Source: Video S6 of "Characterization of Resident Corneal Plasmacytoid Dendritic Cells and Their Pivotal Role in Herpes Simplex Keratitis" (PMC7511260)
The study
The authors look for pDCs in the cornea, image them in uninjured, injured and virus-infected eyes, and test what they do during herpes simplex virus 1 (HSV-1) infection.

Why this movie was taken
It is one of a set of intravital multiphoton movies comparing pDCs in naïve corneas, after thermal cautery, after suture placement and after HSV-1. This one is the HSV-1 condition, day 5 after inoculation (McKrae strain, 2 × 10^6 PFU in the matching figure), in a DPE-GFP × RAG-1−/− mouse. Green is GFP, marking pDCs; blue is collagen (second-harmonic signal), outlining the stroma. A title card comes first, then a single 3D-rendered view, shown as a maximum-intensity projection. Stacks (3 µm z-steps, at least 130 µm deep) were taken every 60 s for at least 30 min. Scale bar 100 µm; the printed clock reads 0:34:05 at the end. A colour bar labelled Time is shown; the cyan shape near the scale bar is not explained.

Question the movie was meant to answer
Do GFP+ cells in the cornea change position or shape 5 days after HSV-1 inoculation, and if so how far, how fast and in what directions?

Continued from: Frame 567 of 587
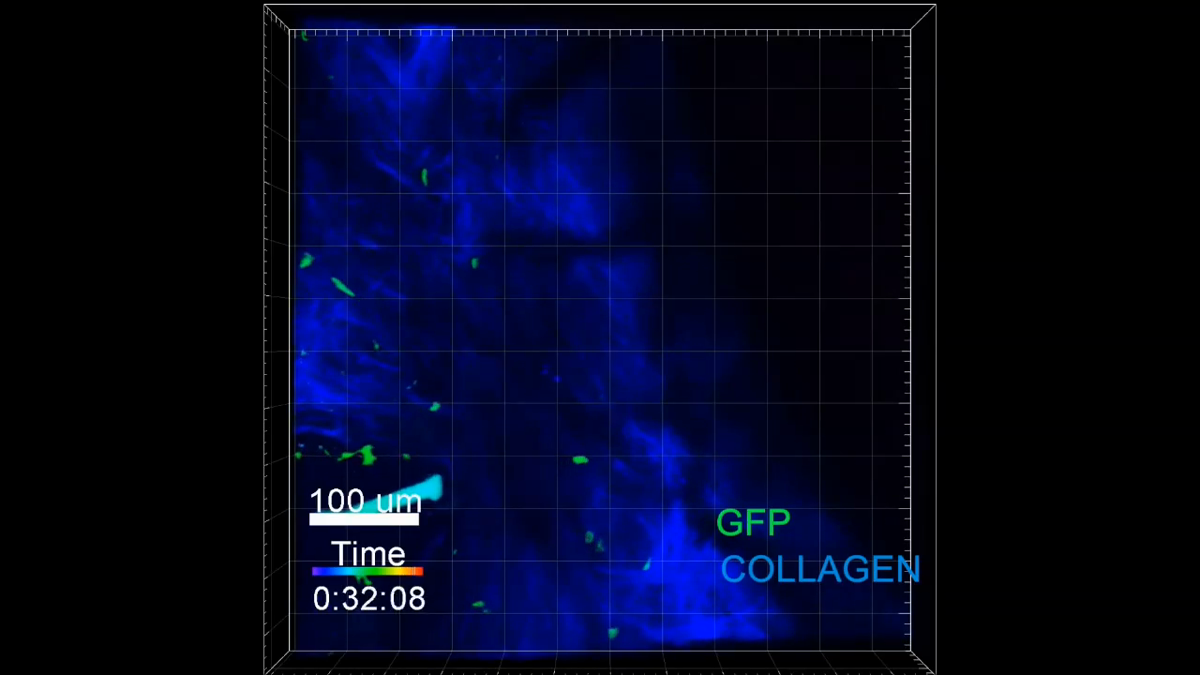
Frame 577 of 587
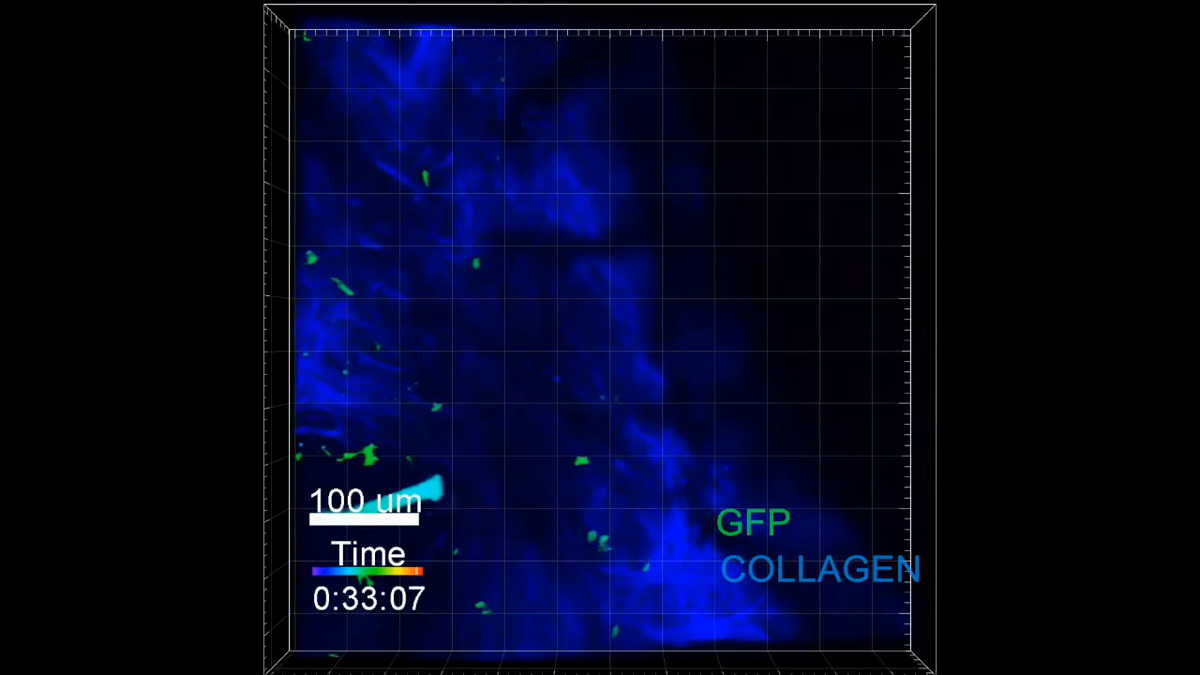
The pDCs spend this minute mostly anchored and reshaping, and both recent crawlers have stopped. The slender spindle cell thins slightly but stays within about 1-2 µm of its place after its 6 µm/min slide, and the pinched rod, now short and thick, only becomes notched. Several separated cells, including that one, shift about 2 µm or less the same way, probably passive tissue motion, with the large object moving about a micron. A compact pDC at the side margin shifts farther, about 5 µm, as its outline changes, so it may be creeping or probing on its own.

In the clustered pair the two bodies stay apart as the lower one enlarges and brightens. The lower-edge pDC takes on a two-lobed outline. Two bodies were seen there earlier, so overlapping neighbours are likelier than a constricting cell; division is not shown. The arched pair's beaded trail persists.

Paired faint spots appear by a sharpening collagen edge, while the mixed-signal body beside the bright collagen shrinks. A depth shift fits these changes better than recruitment or loss.

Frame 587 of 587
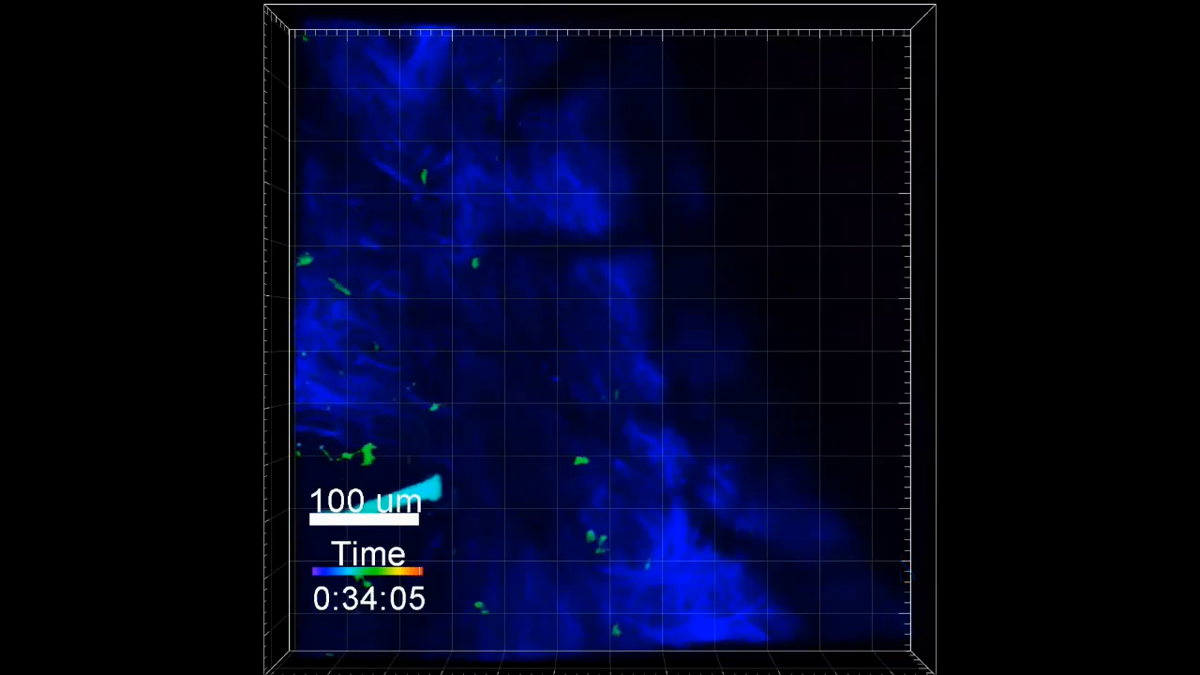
The pDCs end the recording mostly anchored and still reshaping. The compact cell at the side margin continues to change most: it flattens into a wider profile and its centre shifts about 6 µm, undoing last minute's displacement, so probing around a fixed place fits better than creeping. The slender spindle cell thins further without a clear new advance. In the clustered pair, the body that had just enlarged becomes narrow and irregular, so that gain was not lasting growth. One of the paired faint spots at the collagen edge disappears, again weakening any case for recruitment.

Over 34 minutes, then, most pDCs in this infected cornea probe or remodel in place, while a minority crawl in bouts, averaging about 3-4 µm/min with bursts near 10 µm/min. The clearest crawlers do not leave: the spindle cell, the pinched rod and the wandering member of the clustered pair each go out and come back along nearly the same line, on differing headings. That looks more like local patrol on tracks than migration up a shared gradient, and it occurs without mature T or B cells. Neither viral sensing nor interferon release is visible here.

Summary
The cornea is a collagen-rich stroma under an epithelium, where HSV-1 replicates. In other tissues, pDCs sense viral nucleic acid and release type I interferon; neither step is visible here. Without mature T and B cells, GFP should report mainly pDCs. At 0:00 about thirty GFP+ cells, rounded or elongated, lay scattered in and beside the stroma. Over the first minutes tissue and depth shifts mixed with cell movement, including an 8 µm jump of the whole cornea by 4:52. From 5:51, steadier tissue showed most pDCs anchored, repeatedly lengthening and shortening, while a minority crawled in bouts and turned back. A spindle-shaped pDC stepped about 10 µm as a unit by 8:46, ran about 42 µm out by 16:30, came back about 35 µm, then set out again. One member of a mixed-signal pair approached its stationary partner, merged with it in outline by 11:41, separated by 13:38, travelled about 33 µm away by 20:27, and lay beside the same partner again by 29:13. The pinched rod changed direction several times. Rear retraction, probably actomyosin-driven, often accompanied advance. Recruitment, division and death were not shown; collagen signal fell by about 40%, so fading cells may reflect lost focus or light.

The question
Largely answered for this eye. GFP+ cells clearly change shape, and some change position. Most stay within a few microns per minute. Of about fifteen cells followed for ten or more time points, three ranged more than 20 µm and the widest about 40 µm, averaging about 3-4 µm/min with bursts of 9-11 µm/min. Headings differ between cells and reverse within cells, with no common direction, so net displacement understates the path. The best evidence is frames 305-315 (single step), 337-359 (joining and separating), 359-433 (33 µm path and the spindle's turn), 433-507 (both returns) and 527-567. Near-fixed collagen and neighbours limit drift as an explanation there, but not earlier (frames 253-273). Projection hides movement in depth. In the study's naïve movie the cells are branched and most bodies stay in place while processes move; the cautery movie also contains crawlers. Crawling therefore accompanies inflammation and is not specific to HSV-1, though one movie per condition cannot establish frequency.

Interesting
Three pDCs shuttle along their own axes. They stay visible in successive time points, so identity is fairly secure: the spindle cell stays within about 6 µm of one line through an outward run, a return and a second outward run; the pinched rod reverses repeatedly over about 20 µm; the pair's member returns close to its outward path. They may patrol tracks set by lamellae or nerves. Confidence is high for the reversals, low for the cause; labelled nerves and dense 3D tracking would test it.

The pair's member approaches, leaves and returns to the same stationary partner. In the bone marrow of malaria-infected mice, pDCs arrest near macrophages while being primed (PMC9648966), so repeated visits could have a signalling purpose, or merely reflect a shared track. Confidence in a signalling contact is low; finer z-steps and labelled partners would test it.

A beaded GFP trail beside the arched pair persists from 27:16 to 34:05, while the pair's link thins and refills. A flexible process seems likelier than fragments for the link, but the trail itself is undecided. Membrane labelling, a death marker and finer z-steps could separate process from debris.

